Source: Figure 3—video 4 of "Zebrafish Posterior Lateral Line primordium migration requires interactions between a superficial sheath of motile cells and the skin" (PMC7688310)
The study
The authors image the posterior lateral line primordium, a group of 100–150 cells that migrates along the zebrafish embryo between the skin and the somites. They look at cells on its superficial side, next to the skin, and on its basal side, next to the underlying tissue.

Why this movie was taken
It compares control embryos with embryos in which Fgf receptors are inhibited. Top panels: superficial slices; bottom panels: basal slices, from different embryos. Left: DMSO for 6 hr (control); right: 20 µM SU5402 for 6 hr (Fgf receptor inhibitor). Green: LifeAct-Citrine from cxcr4b regulatory elements, marking F-actin. Magenta: membrane-localised mScarlet from the cldnb promoter, active in the primordium and outer skin layer. The text says basal imaging used donor cells carrying both markers transplanted into mScarlet-only hosts, so only some cells are green there; the caption says only double transgenic. Z-projections, processed Airyscan confocal, 5 s apart according to the methods; printed clock 0–290 s. Scale bars 10 µm. In the related plots migration is to the right; the movie's orientation is not stated.

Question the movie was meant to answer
What do actin-rich protrusions on each side of the primordium look like, and which way do they point, with and without Fgf receptor inhibition?

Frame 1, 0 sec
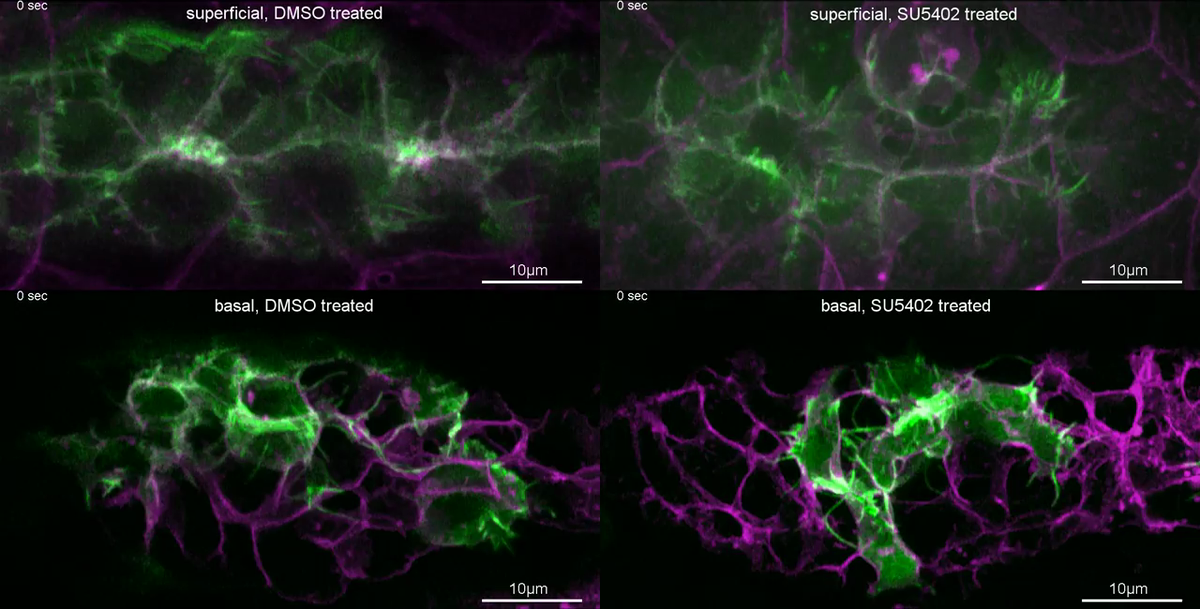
The posterior lateral line primordium is migrating tissue squeezed between skin and somites. In other work, Cxcl12 sensed through Cxcr4b guides it, while Fgf signalling gathers its follower cells into rosettes, precursors of sensory organs, whose apices constrict toward the skin. Cells can extend actin-driven protrusions on both faces, and the experiment asks whether these, and their direction, depend on Fgf receptors. Six hours of inhibition have already passed, so the movie samples an established state.

On the control's superficial side, LifeAct concentrates at two foci about 20 µm apart, where mScarlet-marked cell borders converge: probably constricted rosette apices. Fine actin spikes and fringes extend from surrounding cells. Under SU5402 the paired foci are missing; one smaller actin patch remains, suggesting weakened apical organisation, yet cells still carry spiky actin clusters. The broad, thin outlines without LifeAct belong to overlying skin cells.

Basally, actin is visible only in some cells, consistent with transplanted donors. A control cell bears a spiky fringe on its right side, the presumed direction of travel. SU5402-treated cells also bear protrusions, including long, curved filopodia pointing several ways. Basal protrusion therefore persists without normal Fgf signalling; whether its direction is biased cannot be judged from one frame.

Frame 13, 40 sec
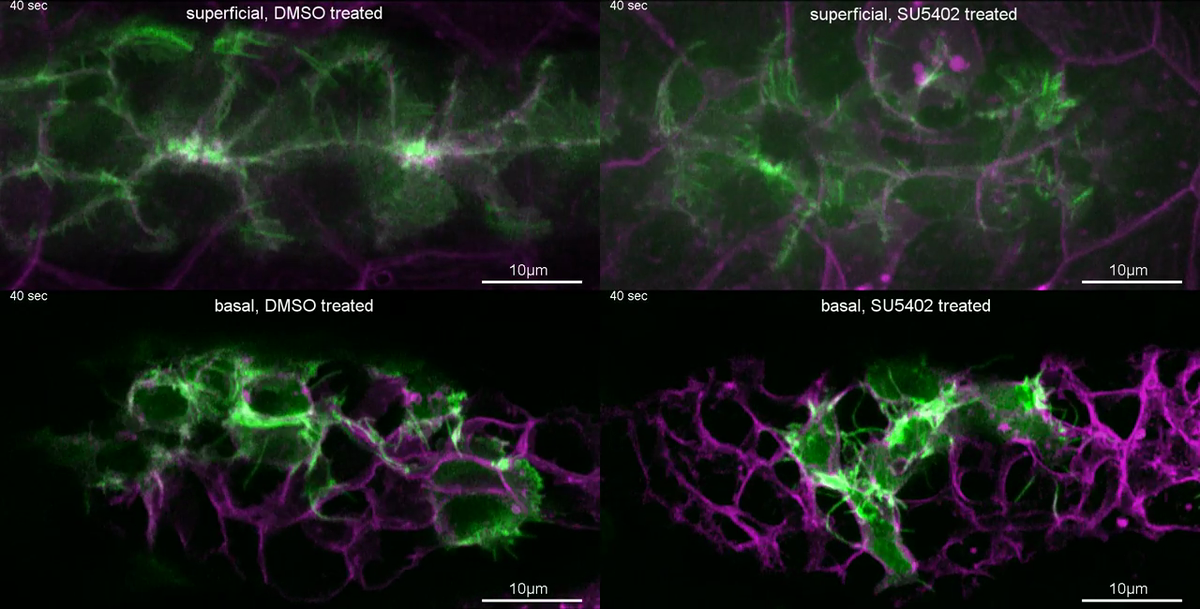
The control primordium travels beneath a stationary skin while actin on both of its faces turns over within tens of seconds. Both LifeAct foci stay at their cell-border junctions and move rightward with them, at about 1 µm/min relative to the skin, as the surrounding protrusions remodel; this supports the idea that they are stable rosette apices, and makes rightward the direction of travel. Beside the right focus, a control cell spreads a broad, faint LifeAct patch forward by 2–3 µm between about 15 and 40 s, probably a thin lamella pushing under the skin. Under SU5402, the single superficial patch narrows, while a cell farther out builds a new comb of parallel spikes from about 30 s, so protrusive assembly remains active.

Basally, the right-hand control donors end with a dense, short fringe along a rounded front that advances about 2 µm, partly with the moving tissue and probably partly through branched actin polymerisation. This front lies beyond an mScarlet border, so it is either a second donor cell or a lamella slid under a neighbour. An SU5402-treated donor concentrates actin at its right end, and a curved filopodium below straightens and lengthens by about 20 s. Both conditions therefore show some rightward protrusion, though too few cells are labelled to establish a bias.

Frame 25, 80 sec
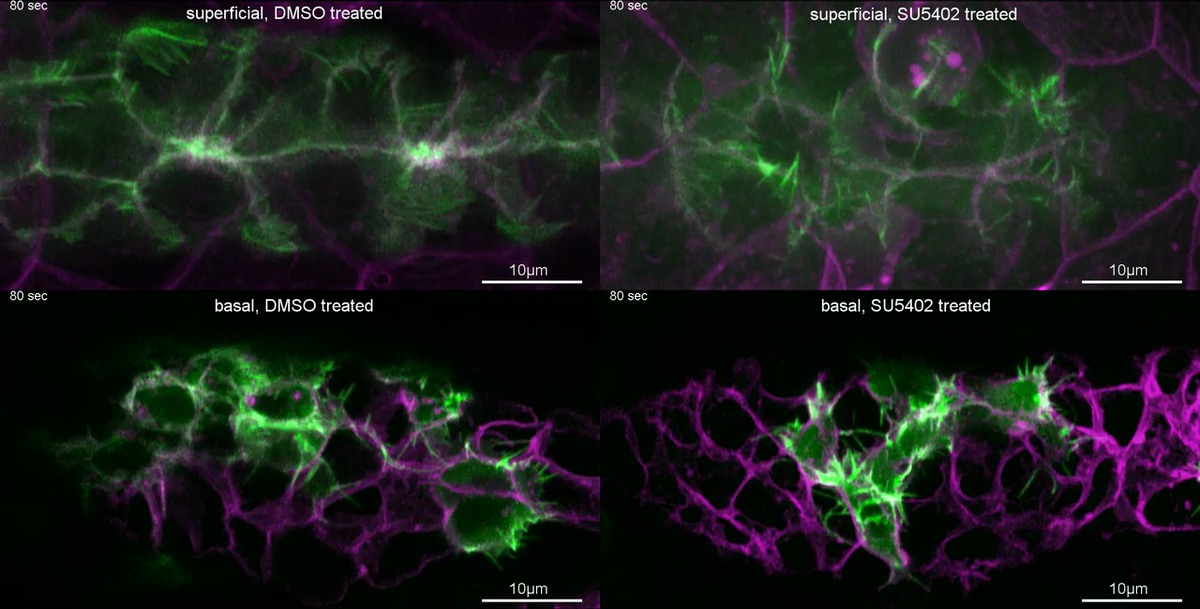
Fgf receptor inhibition leaves the primordium's protrusion machinery running: cells in both conditions take actin structures down and rebuild them within about 40 s. In the control, the two apical foci stay at their junctions while the actin around them reorganises. A compact arc at the primordium's upper margin opens into a fan of separate spikes, as if a dense edge network were being sorted into bundles.

Under SU5402, the remaining superficial patch sprouts discrete, right-pointing spikes by about 70–80 s, while the comb above it shrinks to two bundles. The patch's bright core meanwhile stays at its cell border, so the spikes could arise from a residual apex or from protrusions of adjoining cells.

Basally, the control donors' fringe resolves into longer spikes along the right edge and most densely at the lower right. Their front stalls while their rear follows by about 1 µm, so spike growth here does not carry the edge forward. Inhibited donors also form stout spikes, upward from the lower cluster and up and rightward from the right-hand cell. A long filopodium among unlabelled neighbours shortens. Basal protrusions thus stay dynamic without Fgf receptor activity, though their directions look mixed in these few cells.

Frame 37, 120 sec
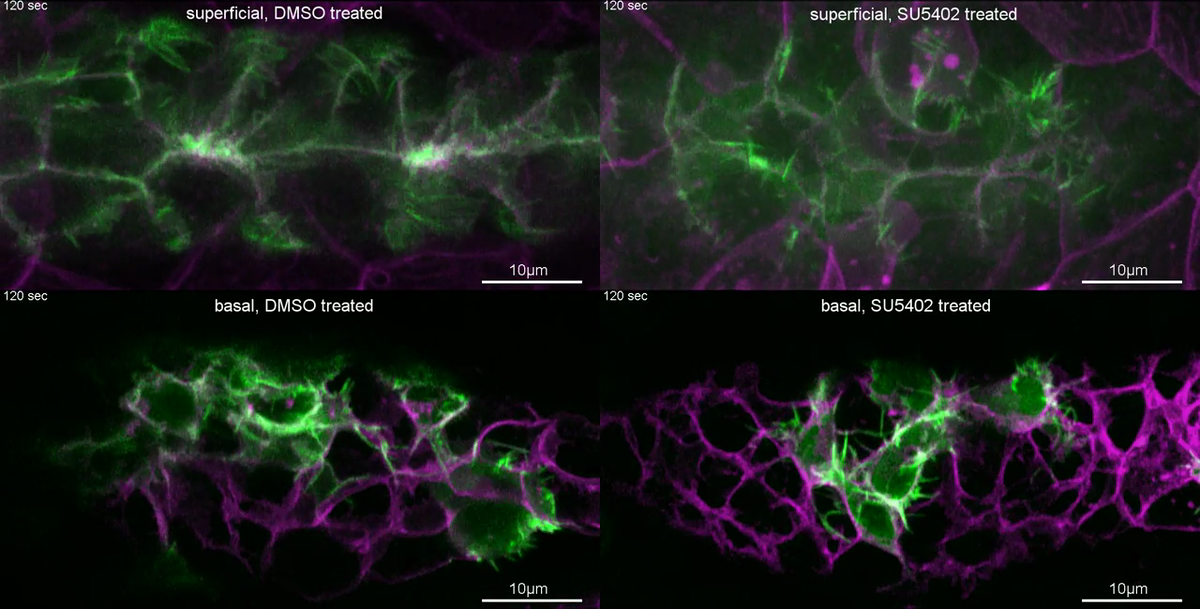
Protrusions in both conditions switch sites and direction within tens of seconds, while the control's apical foci stay anchored at their junctions and travel with the tissue. Below the left focus, a superficial control cell assembles one thick actin bundle inside a strip-like lamella at about 100–115 s; it then dissolves into fine ribs, as if a bundle were being returned to a looser network.

Under SU5402, the superficial patch loses most of its right-pointing spikes and extends a straight bundle leftward from about 90–95 s. Its core keeps its place and brightness on the cell border, so short-lived bundles come and go around a steady focus. The movie cannot tell whether that focus is a residual apex.

Basally, the lower right-hand control donor gathers its spikes into a dense, forward-pointing tongue by 95–105 s, which persists to 120 s. Beyond the mScarlet border above it, a separate short fringe re-forms by 110–120 s. The front itself gains only about 0.5 µm, so actin is being rearranged more than the edge is advancing. Among inhibited donors, the right-hand cell's upper spikes shorten into a ruffled rim, and the middle cell broadens and sprouts spikes down and rightward. The isolated filopodium fades, by retracting or leaving the slice.

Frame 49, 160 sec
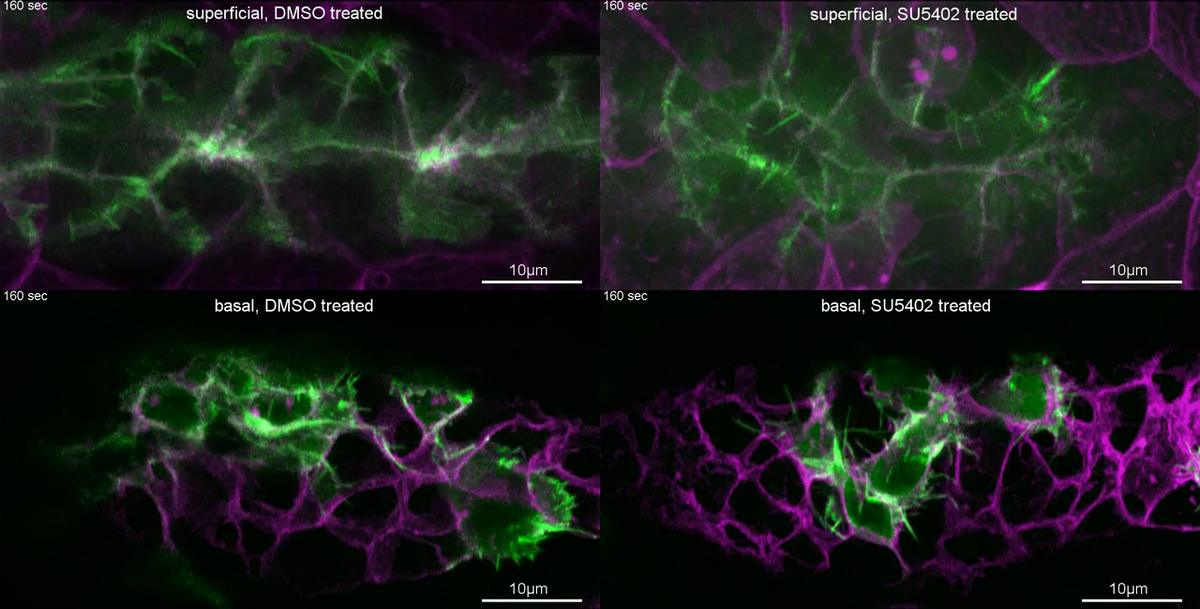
The control's basal donors push a thin process forward while the rest of their front barely moves. The lower right-hand donor's dense tongue narrows at about 130–140 s into a tapered, LifeAct-rich process, whose tip advances about 3 µm by 160 s. LifeAct clusters form inward from the lower edge, with short spikes below them, and beyond the mScarlet border a scalloped, spiky fringe gains only about 0.5 µm, much as tissue movement alone could give. Bundled actin probably drives the process locally.

On the superficial side, the apical foci keep moving forward with their junctions. Below the right focus, the LifeAct sheet stays about 9 µm wide and turns diffuse and finely striated. Its texture drifts rearward over the stationary skin at roughly 1–2 µm/min, as retrograde flow would in a forward-pointing lamella.

Under SU5402, the superficial patch loses its leftward bundle by about 135–140 s and later carries several short spikes. A cluster nearer the primordium's right end condenses into one thick bundle pointing up and right, perhaps through filament bundling. Basally, inhibited donors extend spikes upward, downward and rightward, the left-hand donor holds a straight filopodium leftward across an unlabelled neighbour, and LifeAct from another donor appears at the right edge of view. Protrusion clearly persists; these few cells show no shared direction.

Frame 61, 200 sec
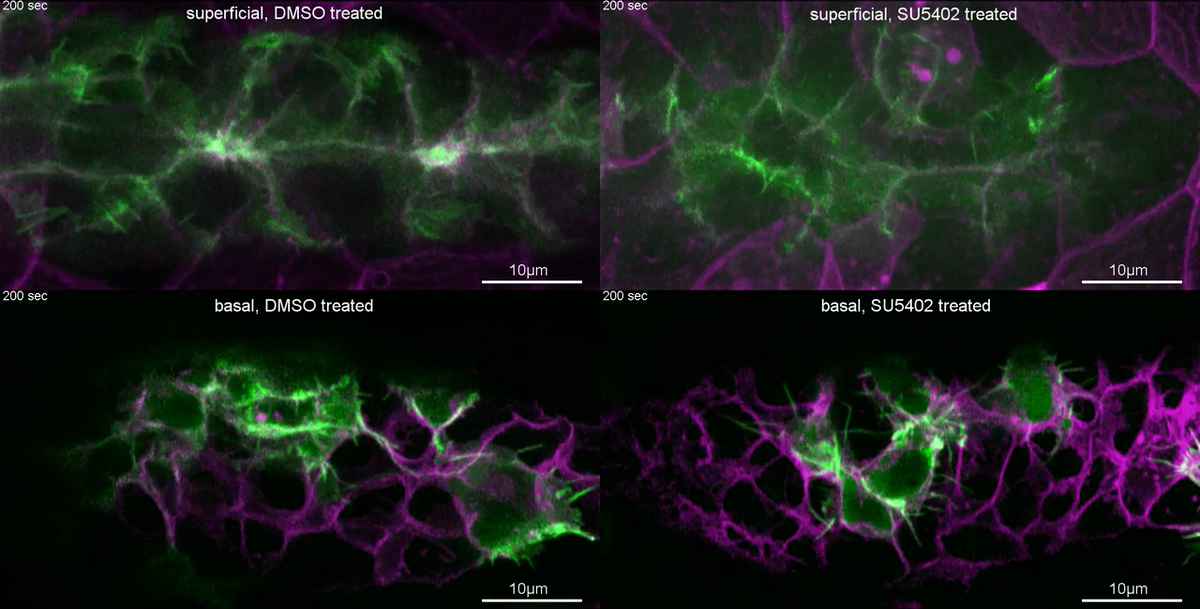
The control's leading basal donors keep a tapered process pointing along the direction of travel and strengthen its base. The process already reaches the edge of view, and from about 180 s LifeAct thickens behind it into a band along the lower-right edge, probably as filaments are bundled. Beyond the mScarlet border, short spikes lengthen rightward from about 180 s, but the broader front moves only about 0.5 µm.

Superficially, the apical foci continue forward with the tissue. The sheet below the right focus begins to withdraw after about 180 s and by 200 s has narrowed from about 9 to 7 µm, leaving a striated arc, so this lamella retreats more slowly than individual spikes turn over. Another control cell, at the far lower left, forms parallel spikes.

Under SU5402, the superficial patch elongates along its cell border into a branched ridge from about 185 s, while the thick outer bundle shortens and splits. Basally, the lower donor cluster loses most of its long downward spikes, and the middle cell's upper-right end grows a dense tuft with spikes pointing several ways. At the right edge of view, another donor spreads a star of spikes leftward from about 180 s, against the presumed direction of travel, although the rest of that cell is out of sight. Turnover thus continues without Fgf receptor activity, and directions remain mixed.

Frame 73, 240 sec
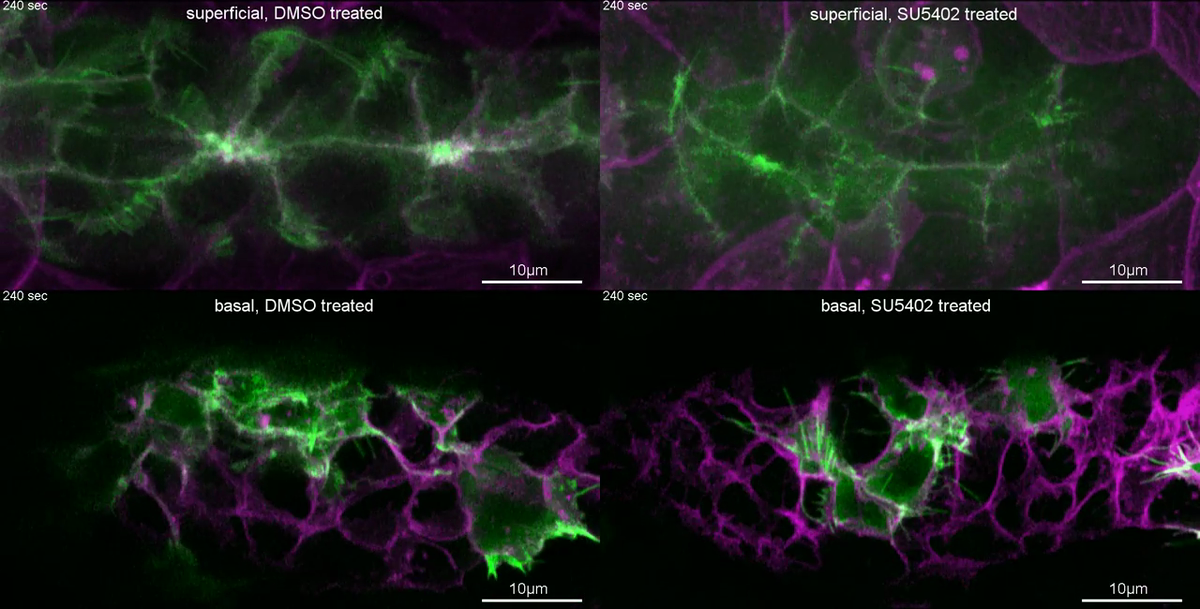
The control's leading basal donors add a second protrusive site while their front moves forward. The lower edge breaks into a spiky fringe by about 215 s and by 240 s lies more than 1 µm farther out, with stout, LifeAct-rich spikes pointing downward at its lower left. A second LifeAct cluster points rightward, with an inward-curved margin between them. That shape suggests the edge is held under tension between the two sites, possibly anchored by adhesions. Over the same interval the front beyond the mScarlet border advances about 2 µm, more than in the preceding 80 s, so forward and sideways protrusion proceed together.

Under SU5402, the left-hand basal donor assembles a comb of parallel, upward-pointing bundles from about 210 s, and it persists to 240 s. Organised bundling thus survives Fgf receptor inhibition, here across the presumed direction of travel. The donor at the right edge of view lengthens its leftward processes.

Superficially, the inhibited patch shortens from a branched ridge to a compact streak on the same border, and the outer bundle dwindles. In the control, the sheet below the right focus fades and shrinks further. Both apical foci persist while cells at the left replace separate spikes with broader, finely spiked fringes, so stable apices still coexist with rapid peripheral turnover.

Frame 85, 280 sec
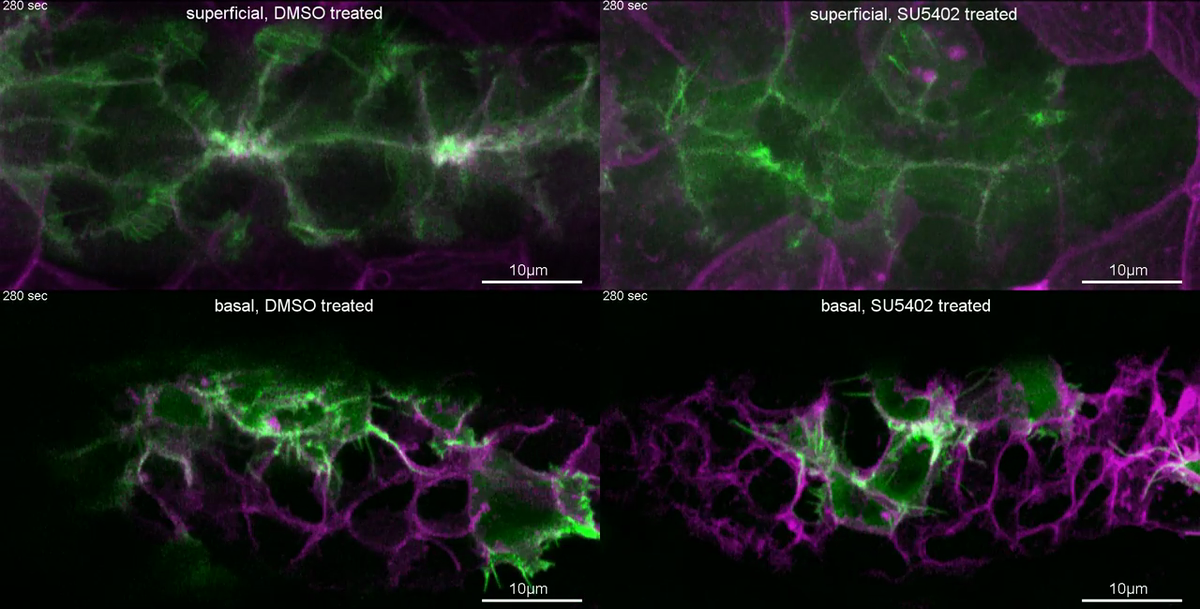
Both protrusive sites of the control's leading basal donors sustain assembly together. By about 255 s the downward spikes at the lower left are longer and thinner, and by 280 s they form a bushy fringe, while the lower edge itself stops advancing. On the forward side, LifeAct outlines the region beyond the mScarlet border from about 250 s and thickens along its right edge, which advances a little over 1 µm. Another control donor draws back: the LifeAct-rich part of its long process between neighbours shortens by about 3 µm as its base brightens, probably through retraction, although the mScarlet line along its path remains and the tip could leave the slice.

Under SU5402, the left-hand donor's upward comb loses its even spacing and becomes a denser tuft. The middle cell gains downward and rightward spikes, and the donor above it a thin leftward filopodium from about 250 s. At the right edge of view, a further donor holds several curved processes about 5–8 µm long that reach leftward and down, so directions remain mixed.

Superficially, the control foci advance with their junctions while a fan between them flattens into a curved band. The inhibited patch lengthens along its cell border, then broadens and branches around a core that stays in place.

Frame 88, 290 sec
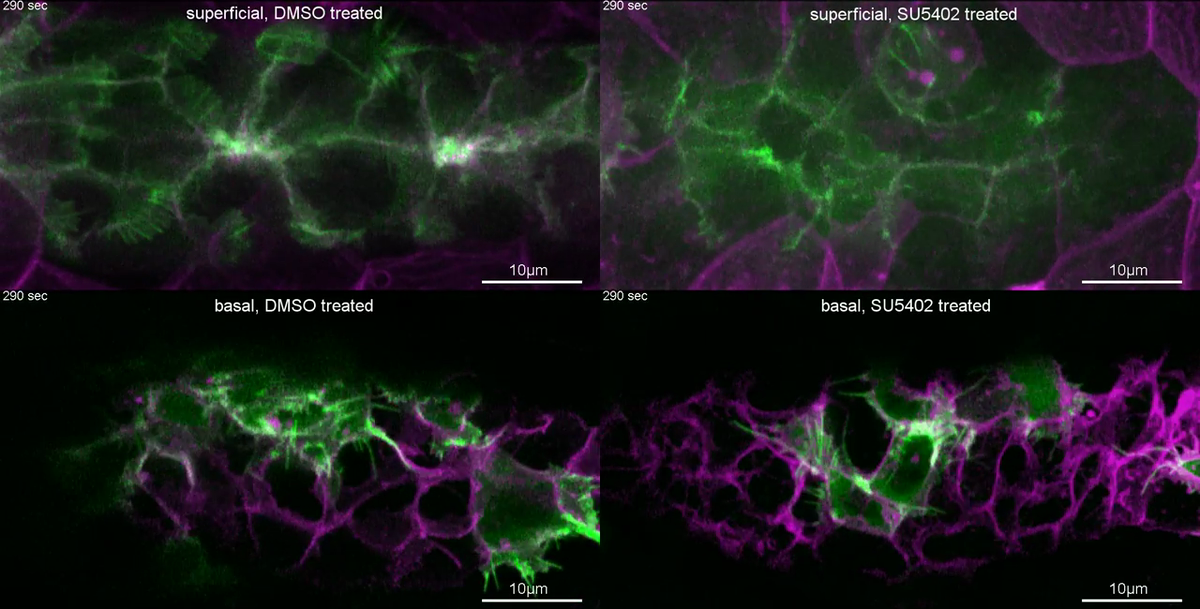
The primordium's actin shows only small changes over these last 10 s, which fits its turnover pace: whole protrusive sites take tens of seconds to rebuild, while individual spikes change faster. In the control, both apical foci remain at their junctions, having travelled about 4–5 µm past the stationary skin since the start, and superficial cells still carry fans of parallel spikes. Basally, the right-hand donors keep LifeAct at both their right edge and their lower-left fringe, and the neighbouring donor's long process does not shorten further, so its retraction has probably paused.

Under SU5402, the superficial patch contracts into a smaller streak, and a little actin cluster farther right loses its rightward extension, while basal donors keep spikes pointing several ways, including long leftward processes at the right edge of view.

Over the whole movie, the clearest difference is the absence of paired apical foci after Fgf receptor inhibition, in one embryo per condition; slice depth and position also decide whether foci are seen. The inhibited tissue barely advances past its skin. Protrusion persists on both faces. Superficial bundles lie mostly along the direction of travel in the control and show no such alignment under SU5402, but testing a bias would need many more cells.

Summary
The primordium migrates as a cohesive tissue whose cells build actin protrusions toward both skin and underlying tissue. In the control, two LifeAct foci, probably constricted rosette apices, persist from 0 to 290 s about 20 µm apart. They keep their place among cell borders while moving 4–5 µm past the stationary skin, which sets the direction of travel. The right-hand basal control donors also move forward, rear by about 5 µm and front by about 7 µm, so most of their advance is tissue movement plus modest spreading.

Around the foci, superficial cells rebuild fans and sheets. One sheet spreads forward within about 30 s and withdraws gradually after 180 s. The basal donors change from a rounded fringe (40 s) to a forward process (130–200 s), then carry downward and rightward sites together (240–290 s).

After six hours of SU5402, paired foci are absent. One superficial patch keeps its core on a cell border while bundles around it point right at 80 s and left from about 95 s. Basal donors keep making spikes, including an upward-pointing comb at 240 s and, at the right edge of view, long leftward processes from 180 s.

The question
The movie answers this partly. It clearly shows protrusions on both faces in both conditions. Superficial control cells make sheets, fringes and fans (80, 160 and 290 s), while inhibited cells mostly carry smaller clusters or discrete bundles (80 and 160 s). Basally, control cells make short fringes, stout spikes and one tapered process; inhibited donors make long spikes and filopodia.

For direction, superficial control bundles lie mostly along the axis of travel throughout, and one sheet's actin texture drifts rearward at 1–2 µm/min, as expected of a forward-pointing lamella. Inhibited superficial bundles show no alignment with that axis, although the cluster nearest the right end still points partly forward. Basal control donors protrude forward (160 s) and sideways (240 s); inhibited donors point several ways, including rearward if the panel shares the control's orientation. With one embryo per panel and few labelled basal cells, this suggests weaker alignment but cannot establish a lost bias.

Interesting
1. The control foci advance at roughly 0.9–1.1 µm/min, whereas the inhibited patch stays put and cell borders ahead of it move about 0.3 µm/min, both measured against fixed skin. Other work reports that blocking Fgf eventually halts the primordium (PMC6107837, PMC5235355). Confidence is moderate: another control movie of this study moves at only about 0.5 µm/min. Tracking nuclei against skin borders in many embryos would test it.

2. The inhibited patch keeps its core while its bundles change, so it may be a residual apex rather than a protrusion. In other work SU5402 removes phosphorylated myosin light chain from these apices (PMC5235355). Confidence is low. Labelling tight junctions and phosphorylated myosin in the same slice would tell; slice depth must be matched, since another control movie shows no foci at all.

3. A rounded mScarlet-marked cell with bright inclusions persists beside or above the inhibited primordium, and fine LifeAct lines cross its outline at 120 and 290 s. A similar rounded cell lies beside an untreated primordium, so it need not reflect the drug. It may be a skin cell, a dying cell or a phagocyte, with primordium cells reaching beneath it. Confidence in its identity is low. Death, chromatin and macrophage markers with depth-resolved imaging would help.

